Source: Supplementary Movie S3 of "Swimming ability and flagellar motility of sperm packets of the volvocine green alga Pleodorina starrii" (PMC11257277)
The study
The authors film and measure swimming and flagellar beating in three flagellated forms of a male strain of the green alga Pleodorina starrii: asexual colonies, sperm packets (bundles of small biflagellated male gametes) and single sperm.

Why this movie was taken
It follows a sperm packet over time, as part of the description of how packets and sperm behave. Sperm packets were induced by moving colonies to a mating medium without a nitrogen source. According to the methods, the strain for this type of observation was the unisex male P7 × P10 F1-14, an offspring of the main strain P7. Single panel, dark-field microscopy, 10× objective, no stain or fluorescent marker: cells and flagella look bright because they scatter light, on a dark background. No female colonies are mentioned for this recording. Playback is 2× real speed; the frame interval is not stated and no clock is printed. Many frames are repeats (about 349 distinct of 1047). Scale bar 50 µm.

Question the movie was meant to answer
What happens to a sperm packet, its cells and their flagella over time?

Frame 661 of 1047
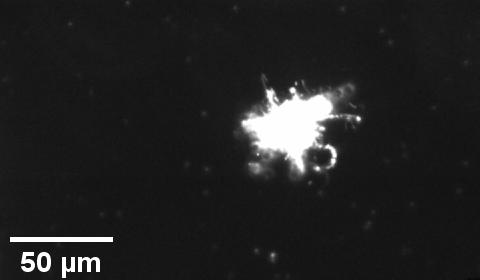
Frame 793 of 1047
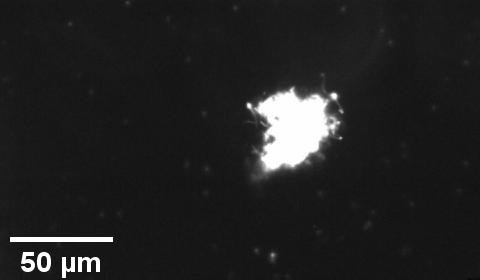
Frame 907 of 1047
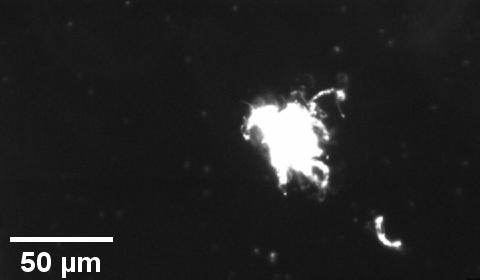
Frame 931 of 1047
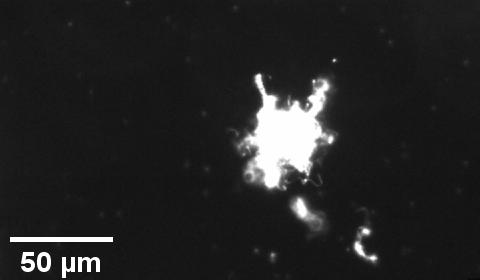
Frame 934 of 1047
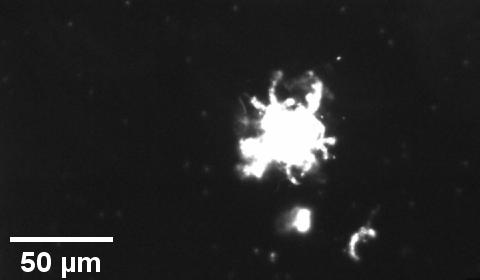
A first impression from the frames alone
Anchored sperm are often straight while freed sperm are usually C-shaped, as if release lets a bent body recoil. Seen: many outstretched, anchored sperm are nearly straight (627, 657, 661, 931, 1039), and the first focused leaver is a straight beaded rod while still hanging at 866. The same cell free is an arc at 907 and in most later views, and the third sperm is also arched at 964 and 970. Inference: the body may be elastic with an intrinsic bend, pulled straight by the outward-facing flagella against a rear attachment and recoiling when the hold fails. Some anchored cells are bent too (597, 661, 687), which could be slack cells or active bending, and an arc seen edge-on looks straight (perhaps 895).

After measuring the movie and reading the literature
Some sperm are already bent before release
In this one movie, at least two departing algal sperm were already curved while still attached to their packet, so a straight body springing into a C at release is not a general rule, although one other cell did look straight in its last attached frame and bent in the next.

Limits first: one packet, projected shapes, no depth and no force test. Whether flagella pull a sperm straight cannot be decided here.

The first reader proposed that anchored Pleodorina sperm are straight and that release lets a bent body recoil into a C. I followed the first clear leaver through its departure. It was bent in 6 of 7 readable attached frames (849-863), straight only at 865, end-on at 867, arced at 869-871, and straight again when free at 873. Two frames were merged with neighbours, so its identity across them is assumed.

I then checked three more leavers. One was bent while attached (1029), though its later departure is inferred. One could not be read before it was free (919-925). One goes against me: a straight rod at 943 and a bent cell just off the packet at 945. Its visible length at 943, about 30 px, is short enough for an edge-on crescent, but this single event looks as the first reader described. So the last clear attached view is straight in 2 of 4, bent in 1 and unreadable in 1. Recoil at release is not a general rule, but it is not excluded for individual cells.

Free sperm are usually C-shaped. The tracked leaver looked straight in 7 of 61 frames (11%), against 9-22% for a rigid arc in random orientation. The one sperm in S4 keeps a crescent throughout its short clip. 

One anchored cell, 645-661, stays nearly straight over nine sampled frames (12-15 degrees per 38 px in the three that could be traced). By eye it is 43-45 px long, beyond the longest free view of 39 px, but a stricter measure gives 32-34 px. At 663 it is curved while still attached, so bending there did not need release. A group comparison leaned slightly towards straighter attached cells but was contaminated by the packet rim.

The source paper already shows curved cells in an intact packet (Fig 1D) and curved free sperm (Figs 1A, 1E, 5, 6). The passages read do not compare body bend across release. Other opened volvocine papers describe spindle-shaped gametes or packet dissociation.

My conclusion, about 65%, is a crescent present before release, with projection and selection exaggerating straightness. Transient straightening of a held cell is possible and rests on one clear case. Fast focal stacks of departing sperm, with and without beating flagella, would decide.

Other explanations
1. Elastic recoil at release (first reader): about 15%. For: 943 to 945, and 865 to 869. Against: leaver 1 bent repeatedly before 865; bent attached leaver at 1029; the 645-661 cell bends at 663 while joined.
2. Transient straightening under flagellar pull, relaxing whether or not the cell leaves: about 40% for the 645-661 cell, and it could also cover 865 and 943; compatible with the best explanation. For: outer flagella, length by eye beyond free views. Against: one clear cell, stricter length does not exceed free views, could be a larger cell or two cells; force untested.
3. Active bending: about 10%. For: frame-to-frame shape changes. Against: S4 shape steady, but that is one cell in a clip of about 0.2 s if filmed at 1,000 fps. Sampling in S3 is too coarse to separate it from rotation.
4. Projection alone for everything: about 20%. For: free straight fraction fits; 943 is short enough to be edge-on. Against: 657-659 by eye.
5. Selection: only outstretched attached cells show against the saturated packet; likely contributes, not quantified.

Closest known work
Nearest: PMC11257277 (source, opened): same cells and movie; shows curved sperm in a packet and free. It does not measure or compare body bend across release. What is left as new is only the possible straightening of an attached cell (1 clear case).
PMC4015742 (opened): Colemanosphaera packets dissociate into spindle-shaped to elongate-ellipsoidal gametes of 5-10 µm; no bend or recoil in the passages read.
PMC6844456 (opened): Eudorina compacta, bundles of spindle-shaped gametes; no shape change in the passages read.
PMC7332039 (opened): Volvox longispiniferus packets gradually dissociate; no body mechanics in the passages read.
PMC12637917 (opened): no match for the dissociation and shape words.
Five searches showed nothing on straightening or recoil of volvocine sperm. The original P. starrii morphology papers were not reached.

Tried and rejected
Automatic attached-cell segmentation: overlay shows many rim traces; discarded, although its whole-segment medians leaned towards the first reader. Feret test at 865: within 1 px of the free maximum, not decisive. Column-width length of the 657-659 cell gave 32-34 px because the packet bulges beside it; the 43-45 px is an eye reading. Ridge tracing failed at 645, 649, 657, 661 and 663. Tracing of the 943 rod failed. My first version said release simply does not change the bend; checking three more leavers found a straight-to-bent case at 943-945, so I narrowed the claim. Repeated frames: sampled neighbours compared all differ.

